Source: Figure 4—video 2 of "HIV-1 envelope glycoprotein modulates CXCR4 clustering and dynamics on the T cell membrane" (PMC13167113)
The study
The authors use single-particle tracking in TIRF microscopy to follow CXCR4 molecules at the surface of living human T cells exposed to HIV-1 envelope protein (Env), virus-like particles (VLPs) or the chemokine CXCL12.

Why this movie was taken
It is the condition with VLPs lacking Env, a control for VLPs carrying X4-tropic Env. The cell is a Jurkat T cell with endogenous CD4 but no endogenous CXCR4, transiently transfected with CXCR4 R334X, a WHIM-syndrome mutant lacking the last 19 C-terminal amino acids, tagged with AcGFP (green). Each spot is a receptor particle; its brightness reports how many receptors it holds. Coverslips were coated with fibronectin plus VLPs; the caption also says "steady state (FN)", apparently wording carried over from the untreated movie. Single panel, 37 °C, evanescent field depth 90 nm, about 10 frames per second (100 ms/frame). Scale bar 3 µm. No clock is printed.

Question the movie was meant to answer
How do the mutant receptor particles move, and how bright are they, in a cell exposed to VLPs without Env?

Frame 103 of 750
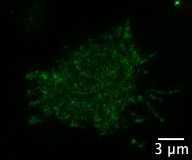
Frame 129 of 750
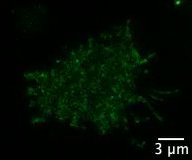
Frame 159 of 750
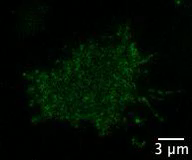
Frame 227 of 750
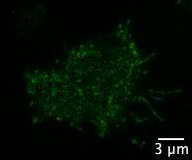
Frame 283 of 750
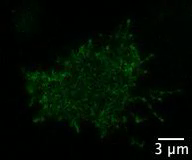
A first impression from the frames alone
One receptor spot stays pinned for most of the movie, and the cell margin later reaches it. Seen: a dim compact spot recurs at nearly the same place (within about 0.2-0.3 µm by eye) in many sampled frames, including 107, 129, 159, 171, 193, 214, 227, 257, 321, 428, 449, 471, 511, 599, 642, 663 and 684. The earlier notes followed it only to frame 227. At first it lies beyond the edge. By about frames 578-684 it sits at or near the tip of a short process. Inference: it is a stable anchor, such as an adherent process tip, membrane held on the glass (possibly by an unlabelled VLP), or a membrane residue that the cell contacts again. Free receptors at the published rate would have moved several times farther, so this fraction is immobile or pinned. In automated tracking it could be counted as an immobile CXCR4 particle although it may only be a membrane tip.

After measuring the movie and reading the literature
Fixed receptor spot, probably a held membrane tip
A glowing spot just outside one T cell stays on the same place for most of the movie and later becomes the outer end of a short cell process, so it is more likely a bit of membrane held on the glass than a single immobile receptor, although no membrane label proves it.

What would settle this cannot be run here: there is no membrane or integrin label, VLPs are unlabelled, and the video is compressed and resampled. The claim is therefore about one spot in one cell.

The spot is real and keeps one site. It lies just off the upper margin, is dim and intermittent in frames 1-120, and then forms a continuous kymograph line to about frame 676. In frames 121-672 it was found in 44 of 45 short averages, with SD 59 and 68 nm; fixed debris gives 12-14 nm. A freely diffusing receptor at 0.02 µm²/s would spread about 470 nm in 20 s. The first reader's place and persistence hold. The margin does come to it: the gap rises from about 0.5 to 1.0 of cell brightness by frame 601, and in frames 600-675 the spot is the outer end of a short process.

I first read two brightness changes as decisive, and a control weakened them. The signal doubles at frames 125-129 and falls at 675-681 while the cell stays steady. But comparable rises occur in 26% and falls in 20% of dim margin pixels, and at most other fixed sites. In frames 677-683 the bright part of the process lies about 0.6 µm nearer the cell, which looks like a partial pull-back. A weak peak nevertheless remains at the site and recovers to about half its former contrast, in a broader patch. This fits a tip that let go and spread again, and also a residue left on the glass.

I keep a held process tip or membrane contact as most likely, about 65%, with a detached islet next at about 20%. Connection to the cell before frame 415 is not shown, since the halo of the edge could fill the gap. The anchor is unknown. Fixed sites occur outside the margin in 4 of 5 other movies, including both without VLPs, so VLPs are not needed for such sites in general; none was found in the fifth, where segmentation may fail.

Times should be shortened: 5 of 5 movies tested show a three-step rhythm that fits 500 acquired frames stretched to 750.

The paper pools brightness and diffusion and, in what I read and viewed, does not discuss tips. Nearly still T-cell microvillus tips in TIRF are already published, as is the warning that membrane shape mimics clusters and slow diffusion. What is left is a modest caution about counting such spots as immobile receptors; whether the authors did so is unknown.

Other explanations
1. Detached membrane islet or residue that the process later covers: about 20%. For: separate from the margin until about 415; an islet at (133,141) is as still (SD 26 and 44 nm); weak signal stays at the site after 677. Against: it became brighter at 125-129 with no visible contact, though a contact outside the evanescent field cannot be excluded.
2. One immobilised receptor or nanocluster in otherwise flat membrane: about 6%. Against: outside the flat footprint until late; brightness does not simply bleach.
3. Debris or camera defect: about 3%. Against: real debris keeps amplitude 13-14 and SD 12-14 nm.
4. Separate spots using the same place, or ordinary margin flicker: about 6%. For: steps are common at the margin. Against: continuous kymograph line.
VLP as anchor: untestable here; fixed sites on 2 of 2 FN-only movies show only that one is not needed for such sites in general.

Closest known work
PMC4361759 (opened) is nearest: TIRF of T-lymphocyte contact spots about 0.4 µm wide, under a second to a minute or more, read as microvillus tips, coordinate SD 46-348 nm (mean 131), still periods broken by shifts of a few tenths of a micrometre. Same: scale, stillness, lifetime. Differs: membrane dye, model or nonadhesive surfaces, not CXCR4 on FN+VLP. Left as new: only that tagged CXCR4 R334X shows such a spot.
PMC11217499 (opened): membrane folds and filopodia mimic clusters and lower apparent diffusion; the same warning, other proteins and method.
PMC5674152 (opened): integrin alpha5beta1 and fibronectin hold migrasomes still on retraction fibres; NRK cells, longer times.
PMC9315926 (opened): same group's CXCR4 tracking, about 17% immobile at rest; no tip analysis in the passages read.
PMC6689027 (abstract only): filopodia adhesion under pulling.

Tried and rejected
My first version claimed that stepwise filling and a permanent release identify a tip. A control rejected both as proof: similar rises and falls occur in 26% and 20% of dim margin pixels, and weaker signal returns at the site after 677. Per-frame outer-edge positions also scatter (0.5 and -1.5 px again at 683-685). Also rejected: the occupancy census for the target (mask swallowed it), bridge detection in the gap (halo), bleaching-step counts (8-bit, compressed, resampled video), VLP versus FN counts (one cell each).

